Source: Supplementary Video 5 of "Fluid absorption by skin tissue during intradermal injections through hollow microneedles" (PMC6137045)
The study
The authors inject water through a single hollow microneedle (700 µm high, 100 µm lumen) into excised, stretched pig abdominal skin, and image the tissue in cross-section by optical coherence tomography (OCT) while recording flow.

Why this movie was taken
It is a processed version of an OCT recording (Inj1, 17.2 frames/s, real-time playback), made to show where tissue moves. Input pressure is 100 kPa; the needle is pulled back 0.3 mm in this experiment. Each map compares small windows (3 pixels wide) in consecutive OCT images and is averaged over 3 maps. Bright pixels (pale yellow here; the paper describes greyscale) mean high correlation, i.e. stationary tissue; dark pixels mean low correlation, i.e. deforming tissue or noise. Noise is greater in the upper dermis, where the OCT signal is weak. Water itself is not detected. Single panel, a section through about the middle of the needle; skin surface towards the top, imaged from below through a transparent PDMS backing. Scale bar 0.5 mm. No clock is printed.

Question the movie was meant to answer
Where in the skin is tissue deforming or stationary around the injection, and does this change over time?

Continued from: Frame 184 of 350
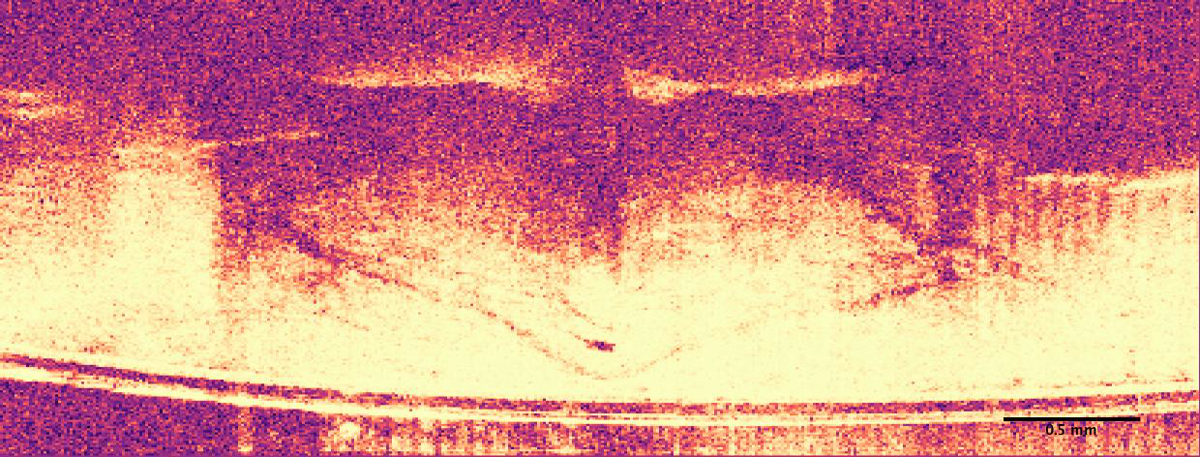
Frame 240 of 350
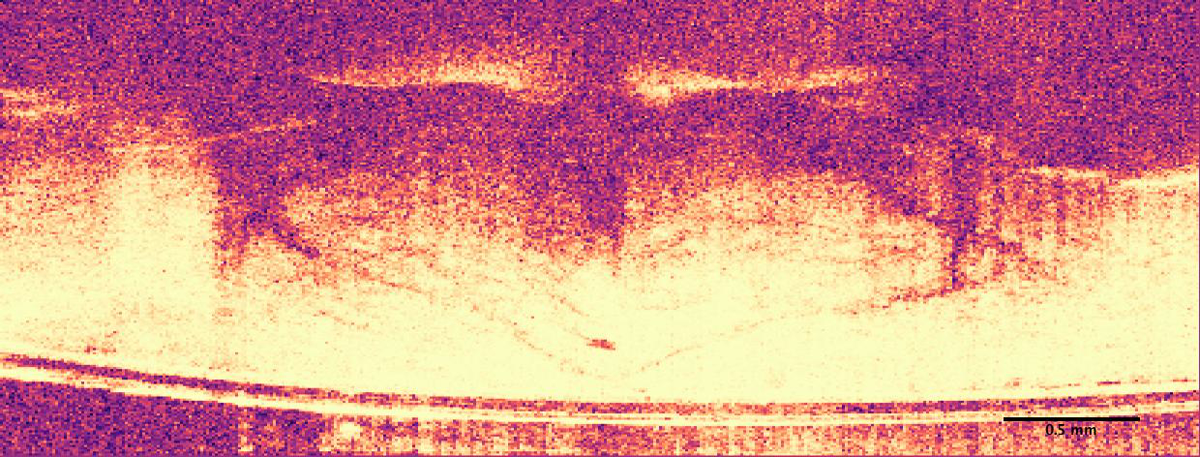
Over about 3.3 s the injected region probably keeps swelling slowly, and the lift is drawing in more neighbouring skin. Beyond one lobe, the surface line steepens further, rising roughly another 0.05 mm toward the needle. On the opposite flank, a previously almost level line now rises at its inner end, while its outer end stays anchored. Continued water uptake would do this, although slow viscoelastic creep could contribute.

The strained margins travel with this lift. On one side the low-correlation zone has moved about 0.1 mm outward and sharpened into a narrow, branching seam, with quiet dermis filling in behind it. On the other it has moved about 0.07 mm, and short strands form a clearer fork. The seam is therefore a moving boundary between lifted and anchored tissue rather than a fixed hinge. Fibre bundles or septa may shape its branches, though shadowing may still darken the vertical parts.

The fading arm of the V-shaped band is faintly traceable again toward the seam. Residual slip may therefore persist along the base of the lifted tissue.

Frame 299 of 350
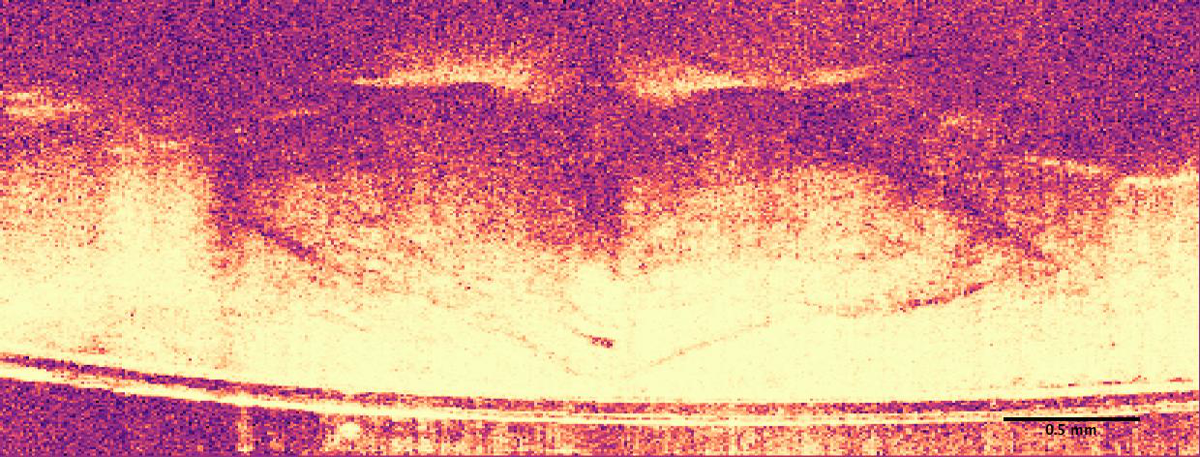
The region around the needle probably continues to swell, and its strained margin steps outward again. On both flanks the surface lines rise another 0.03–0.05 mm on their needle side, while the outer end on one flank stays anchored. The line above the lobes hardly rises, as expected if it is the needle's fixed base, so lift is spreading sideways.

On one flank the vertical limb of the seam fades and correlated dermis fills much of its place. Low correlation now follows an oblique band from the lobe's shoulder down and outward. At shallow mid-dermis this margin lies about 0.2 mm farther out than 3.4 s earlier, faster than in the previous interval, because the inner seam has merged with a strand that lay beyond it. Strain has thus passed from one boundary to the next, perhaps as a layer or septum gave way. On the opposite flank the margin moves only about 0.07 mm, so spreading is unequal.

Below the oblique band, a sharper strand slopes toward the needle, roughly mirrored by a single strand left from the opposite fork. Lifted tissue may slip along these over quiet deep dermis, though water-filled clefts would look similar. The pocket stays dark.

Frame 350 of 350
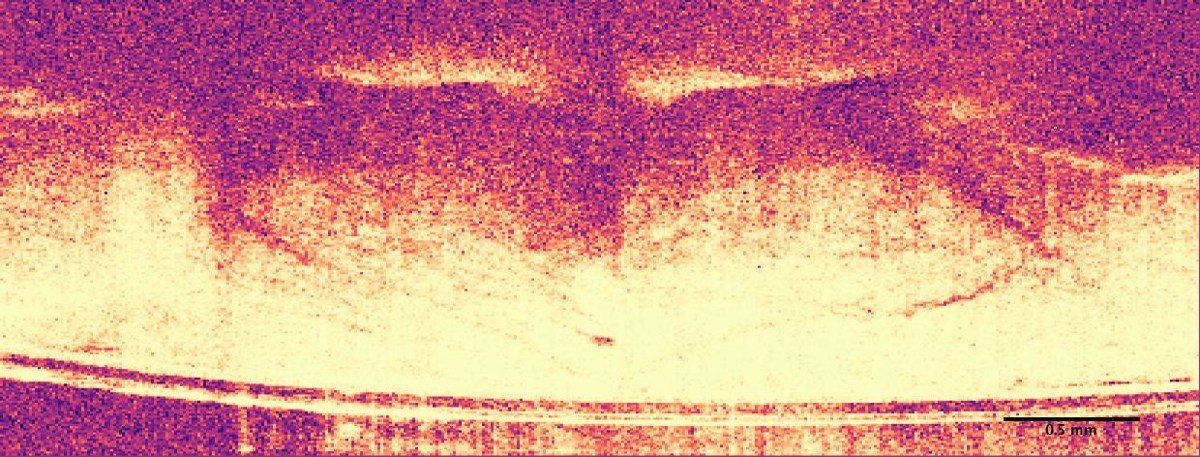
The injected region is probably still swelling slowly as the movie ends, with its remaining strain confined mainly to the lobe margins. Over about 3 s the line above the lobes hardly rises, whereas the skin surface beyond each lobe lifts roughly 0.03–0.04 mm, so lift continues at the shoulders.

On one flank the strained margin moves another 0.05–0.1 mm outward and correlated dermis fills more of the lobe edge. The lower strand lengthens outward and curves up to meet the narrowed oblique band, forming a pointed, nearly continuous boundary around the lobe tip. Collagen here is probably shearing between a slowly lifted block and anchored dermis, though a water-filled cleft remains possible. On the opposite flank the margin has almost stopped and its strand weakens, so spreading is now mainly one-sided.

The V-shaped band has faded almost completely, so slip or a cleft along the deep base is dying out. The pocket persists, clearly smaller, perhaps because its fluid is being taken up or the surrounding collagen is closing in. The deep dermis stays quiet, but stillness cannot exclude continued percolation of unseen water.

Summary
Dermis is a wet collagen and elastin meshwork, so water forced in faster than it can percolate should push fibres apart and lift the overlying skin. The excised skin stayed at rest for about 1.5 s around the fully inserted needle. At 1.5–1.6 s (frames 27–29) nearly the whole sheet moved. The OCT recording of the same injection shows why: the needle rose 0.28–0.30 mm in about 0.12 s and then stood still. The outlying and basal dermis soon settled, and by 1.9 s (frame 34) motion centred on the needle, so tissue recoil, creep and probably inflow outlasted the retraction.

By 3.7 s (frame 64) tissue beside the needle had largely recovered above a V-shaped band. From then on the strained margins travelled outward. In shallow mid-dermis, the distance between them grew from about 1.9 mm (frame 100) to 2.8 mm (frame 345), mostly slowing with time. The skin surface 1.1–1.3 mm from the needle rose about 0.25 mm between frames 64 and 347, toward the level of the needle base. Continued swelling is likely, but water was never seen. The bright line above the lobes is probably that base, so its 0.3 mm rise records retraction, not swelling.

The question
The movie answers the question largely. None of the dermis visibly deforms before retraction (frames 1–26), nearly all of it does at frames 27–29, and deformation is concentrated around and above the needle by frame 34. It then contracts to a V-shaped band that fades, and to margins that move away from the needle (frames 64–350). Distant dermis recovers early, and most deep dermis beneath the needle is stationary later. The persistently dark shallow dermis remains unresolved, because weak signal and deformation look alike there. High correlation can also hide slow movement: in the OCT recording, bright lobes rise about 0.02–0.04 mm after frame 64. The map therefore shows rapid deformation well, but not water's extent, and cannot by itself separate recoil from inflow.

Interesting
First, the V-shaped band's apex lies less than 0.1 mm below the tip's position before retraction, and a second injection shows the same V. It is probably a shear boundary between dermis re-expanding after compression and dermis pinned to the backing (moderate confidence). Retracting without pressure, and on a softer or free backing, would test this.

Second, a small dark pocket persists near the tip's original depth and is dark in OCT too. It shrinks from frame 125 to frame 350. It could be a fluid-filled void left by withdrawal that feeds water into the matrix (moderate confidence for a void, low for an inlet). Insertion and retraction without injection, followed by histology, would test this.

Third, the strained margins move outward at about 0.06 mm/s early and mostly more slowly later, stepping from one strand to another on one flank. They probably mark the edge of the fluid-swollen, lifted region (moderate confidence), with collagen bundles or septa guiding the steps (low confidence). Injecting dye, freezing the skin at successive times and comparing dye with the margin and with collagen would test both.

